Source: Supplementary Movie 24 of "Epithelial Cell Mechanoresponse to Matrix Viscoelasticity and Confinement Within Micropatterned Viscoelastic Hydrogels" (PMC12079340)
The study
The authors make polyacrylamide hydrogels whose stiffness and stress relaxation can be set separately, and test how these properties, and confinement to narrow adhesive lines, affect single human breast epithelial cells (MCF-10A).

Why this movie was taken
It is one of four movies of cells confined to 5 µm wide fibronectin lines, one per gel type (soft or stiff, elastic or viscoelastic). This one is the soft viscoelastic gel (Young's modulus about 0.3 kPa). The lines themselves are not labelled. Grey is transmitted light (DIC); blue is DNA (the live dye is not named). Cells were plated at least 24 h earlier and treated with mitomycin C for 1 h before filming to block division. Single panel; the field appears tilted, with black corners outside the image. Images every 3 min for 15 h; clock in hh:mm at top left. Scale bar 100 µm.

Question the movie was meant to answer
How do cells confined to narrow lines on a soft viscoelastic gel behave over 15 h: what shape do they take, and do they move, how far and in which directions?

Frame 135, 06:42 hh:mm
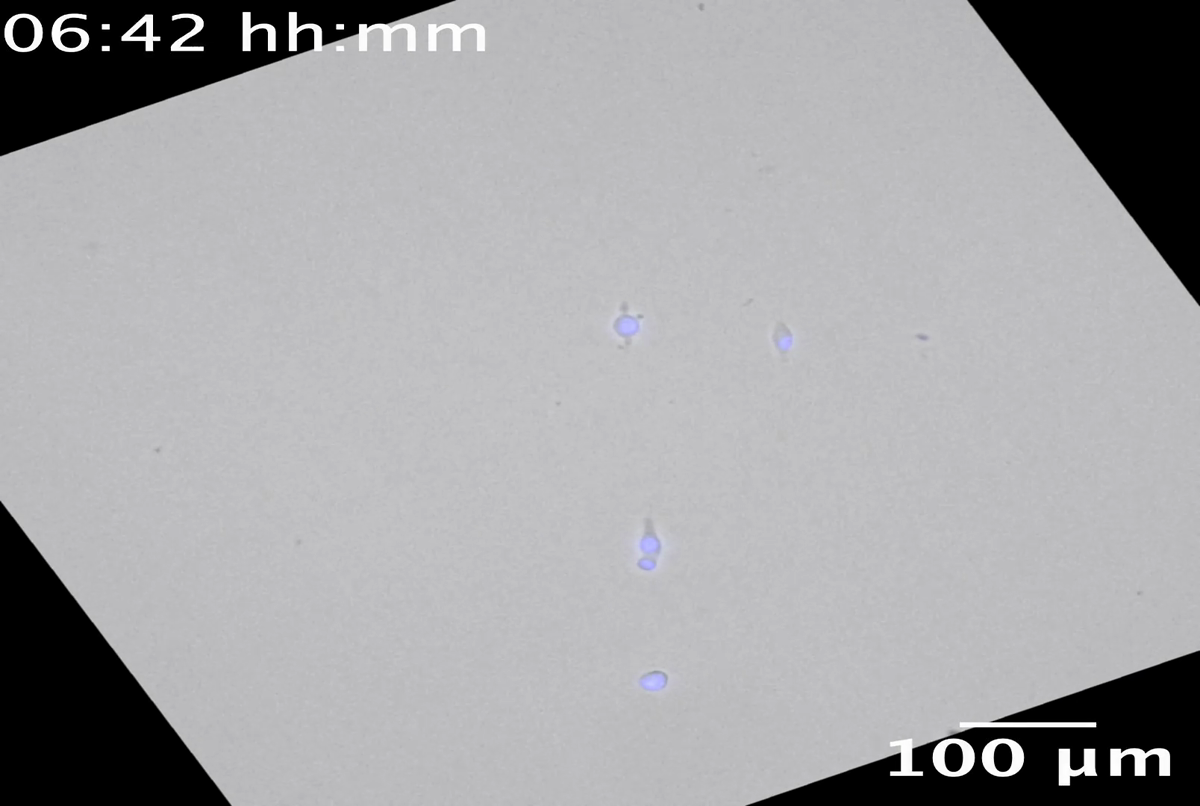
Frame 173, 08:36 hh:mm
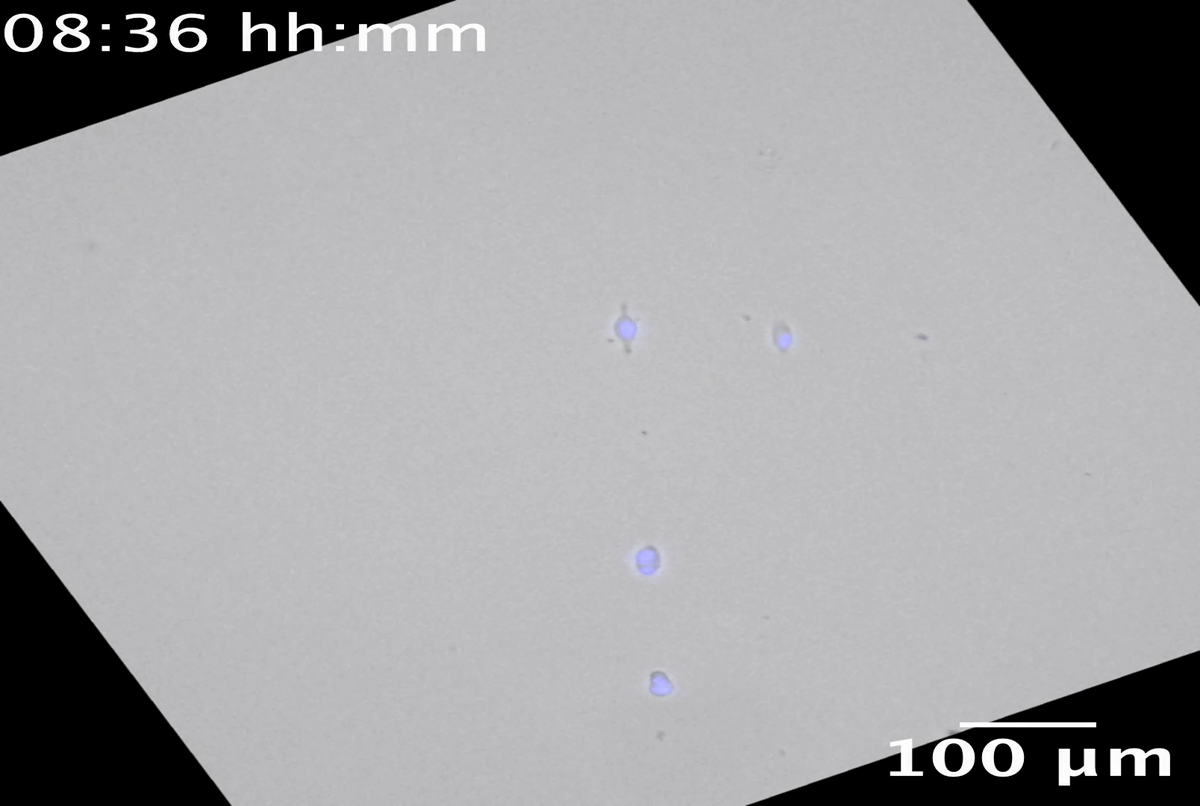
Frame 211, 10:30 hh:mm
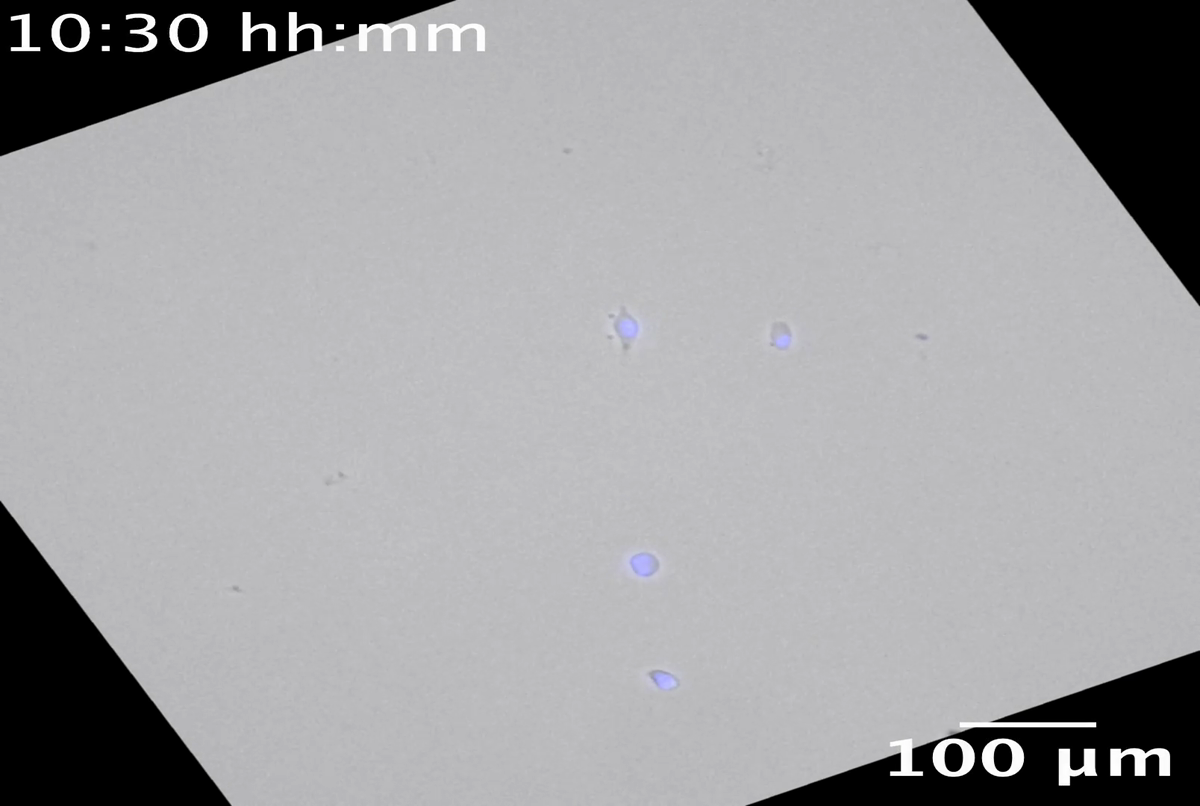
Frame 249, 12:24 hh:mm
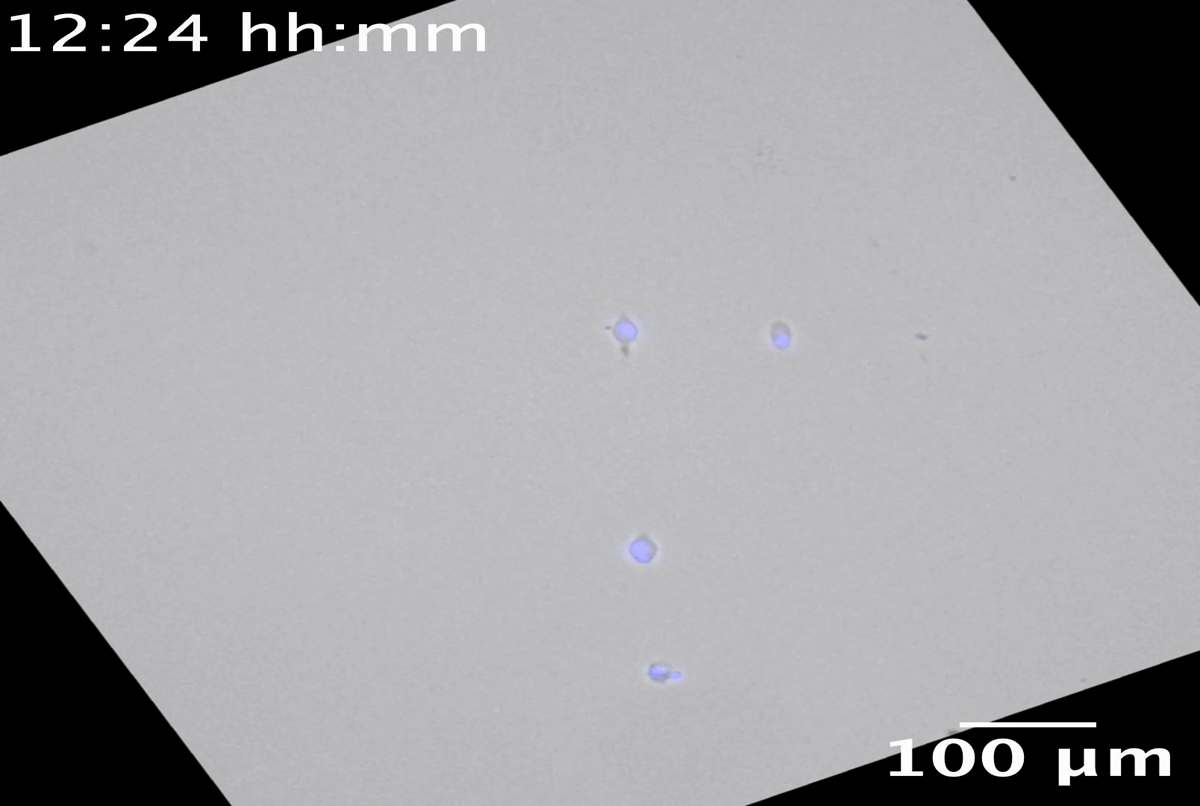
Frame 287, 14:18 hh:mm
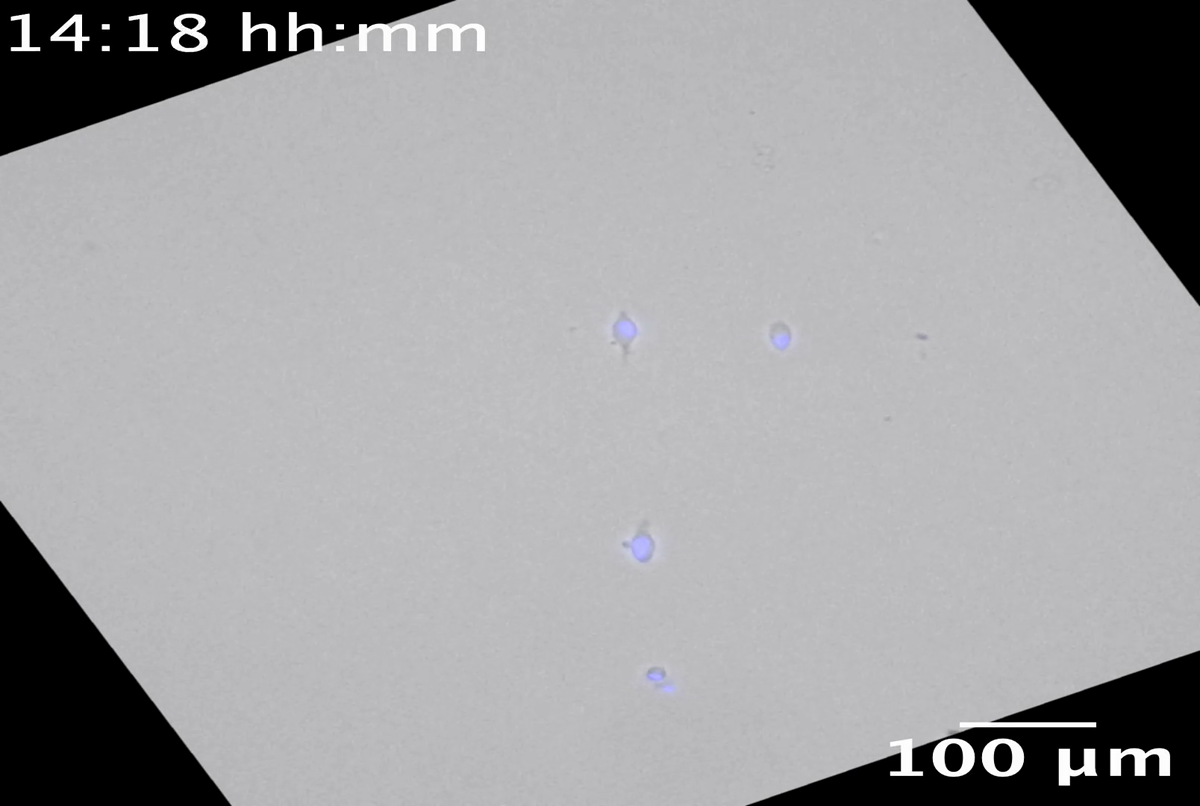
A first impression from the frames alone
The pair separates to a thin neck, then becomes one round outline: cell-in-cell entry or a retracting division bridge?. Seen: the two DNA signals are about 30 µm apart with a thin neck at about 07:27. By 08:36 they share one outline, and by 09:15 a smooth oval that then moves as one unit. Known: MCF-10A cells can undergo entosis, in which one cell enters another, when matrix attachment is weak; it depends on cadherin and Rho–ROCK contractility. Inference: a very soft gel with narrow lines could favour this. The neck instead suggests daughters still joined by a bridge that collapses into one binucleate cell. The notes mention engulfment and fusion but not these specific routes, which predict different membrane layouts.

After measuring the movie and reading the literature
Touching cells part, then share one outline
In one pair of touching breast cells on a very soft, narrow track, the cells stretched until barely joined and then came together within about 80 minutes into one smooth outline that lasted to the end of the movie; the images cannot tell tight packing or stacking from one cell entering or fusing with the other.

The tests that would decide this finding could not be run: there is no membrane label, no optical section and no count across gels, and the single-cell control for the DNA fit crashed. What follows concerns 1 pair.

On a very soft gel, a cell confined to a 5 µm line has little to hold on to, and a touching neighbour may be its firmest attachment. The observation holds. The two DNA signals lie 14-15 µm apart at frames 75-111, stretch to 27.5 µm at frame 147, and close to about 12.6 µm by frame 189. The neck falls below detection at frames 145-154 and is broad again by 160. By about 09:00 there is one smooth outline, which lasts to the end. The picture is compressed vertically by about 1.49, so the apparent circle is an oval of about 28 x 22 µm.

The interpretation cannot be settled. During closure the bodies sit end to end with flush borders and a line across the full width, which looks like a widening contact. The line is lost after about frame 182. Outline area falls from 520-550 to 451-465 µm2, which near-complete packing, stacking, entry or fusion could each give. No vacuole or crescent nucleus is resolved, but the blue overlay is clipped.

Two other shared outlines, one in the soft elastic movie and one lower in this movie, later opened into two bodies. They suggest that a smooth outline can hide two bodies for hours, but it was not shown that they began as two cells. A further pair stayed end to end for 15 h.

I lean to reversible compaction with partial overlap (about 50%), since this pair had already cycled once between close and stretched. Against it, the pair never reopens, its earlier notch is gone, its outline is smaller than in the earlier close phase, and it later spreads like one cell. Entosis (about 20%) fits weak attachment and can look normal for hours. A retracting division bridge (about 12%) is known in fibroblasts on soft gels, but unequal lobes and bodies, mitomycin and the absence of division argue against it. Fusion (about 10%) has no specific support.

Figure 4 and the text examined do not report it; the supplementary figure images were not opened. That softness is the cause is untested. Interest is low: one ambiguous event with an ordinary explanation available.

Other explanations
Cell-in-cell entry (entosis): about 20%. For: weak matrix attachment, lasting shared outline, unequal bodies, lost boundary, merged outline not far above the larger body alone (451-465 against about 400 µm2). Against: no vacuole, inner ring or crescent nucleus is resolved, though at this resolution and with clipped blue their absence is weak evidence; the lower DNA lobe sits at the pole. Early entosis can last hours with a round, normal inner nucleus, so the movie cannot exclude it.
Collapse of a division bridge into a binucleate cell: about 12%. For: thin neck then closure; soft gels cause bridge regression in fibroblasts. Against: unequal DNA lobes (fitted widths about 6.5 x 7.4 and 4.8 x 4.6 µm) and bodies (about 400 and 190 µm2); no division is seen; mitomycin was given; over 7 h pass before closure. Clipping limits the size comparison. Untested: no midbody label.
Fusion of unrelated cells: about 10%. For: one outline, lost boundary, late spindle spreading. Against: nothing specific supports it; no membrane or cytoplasm label.
Focus or display effect hiding the boundary: about 8%. The compressed vertical axis makes the oval look round, and a cell rising over its neighbour would hide a boundary; but the fitted closure is smooth over many frames.

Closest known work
Nearest: PMC4571092 (opened by passages): dermal fibroblasts on soft (1.6 kPa) fibronectin polyacrylamide gels form a bridge that regresses, leaving binucleate cells. Same: soft gel, neck, then one body. Differs: fibroblasts, followed from mitosis, no lines; here no mitosis is seen.
PMC5505699 (opened by passages): entosis in adherent epithelial cells driven by mitosis after Cdc42 loss. Same: epithelial, adherent. Differs: needs division and Cdc42 loss, shown by confocal.
PMC5624876 (opened by passages): entosis stages in adherent A431 and MCF7, with vacuole and crescent outer nucleus, stage times about 1, 7, 3, 3 and over 24 h, inner-cell exit in 4 of 13. Differs: tumour lines, structures picked after formation, no soft gel.
PMC3722483 (opened by passages): review of how cadherins and cortical tension set contact size.
PMC3773336 (abstract opening only): cell collisions on micropatterned substrates.
Left as new: only one unlabelled example of a stretch-and-close cycle ending in a shared outline on a soft viscoelastic line.

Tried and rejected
Row-profile peak separation in a check often caught noise (values of 50-144 µm) and was replaced by the two-blob fit. Integrated blue as a test of nuclear overlap or loss was rejected because blue is clipped. The first crop of the bottom body missed it and was redone. Backward blob fits failed: the S24 lowest body lost track before about frame 228, and the S23 body was poorly fitted even after it opened (ratio 1.1), so both comparisons rest on images. The single-cell control fit crashed and could not be rerun, so a two-blob ratio of 1.3-1.4 is uncalibrated. The left S23 pair looked like a merge in sampled frames, but one body goes out of focus and its DNA signal fades; not counted. Two-body openings in S23 and S24 were first treated as clean controls; that is withdrawn, since late division or fragmentation was not excluded.

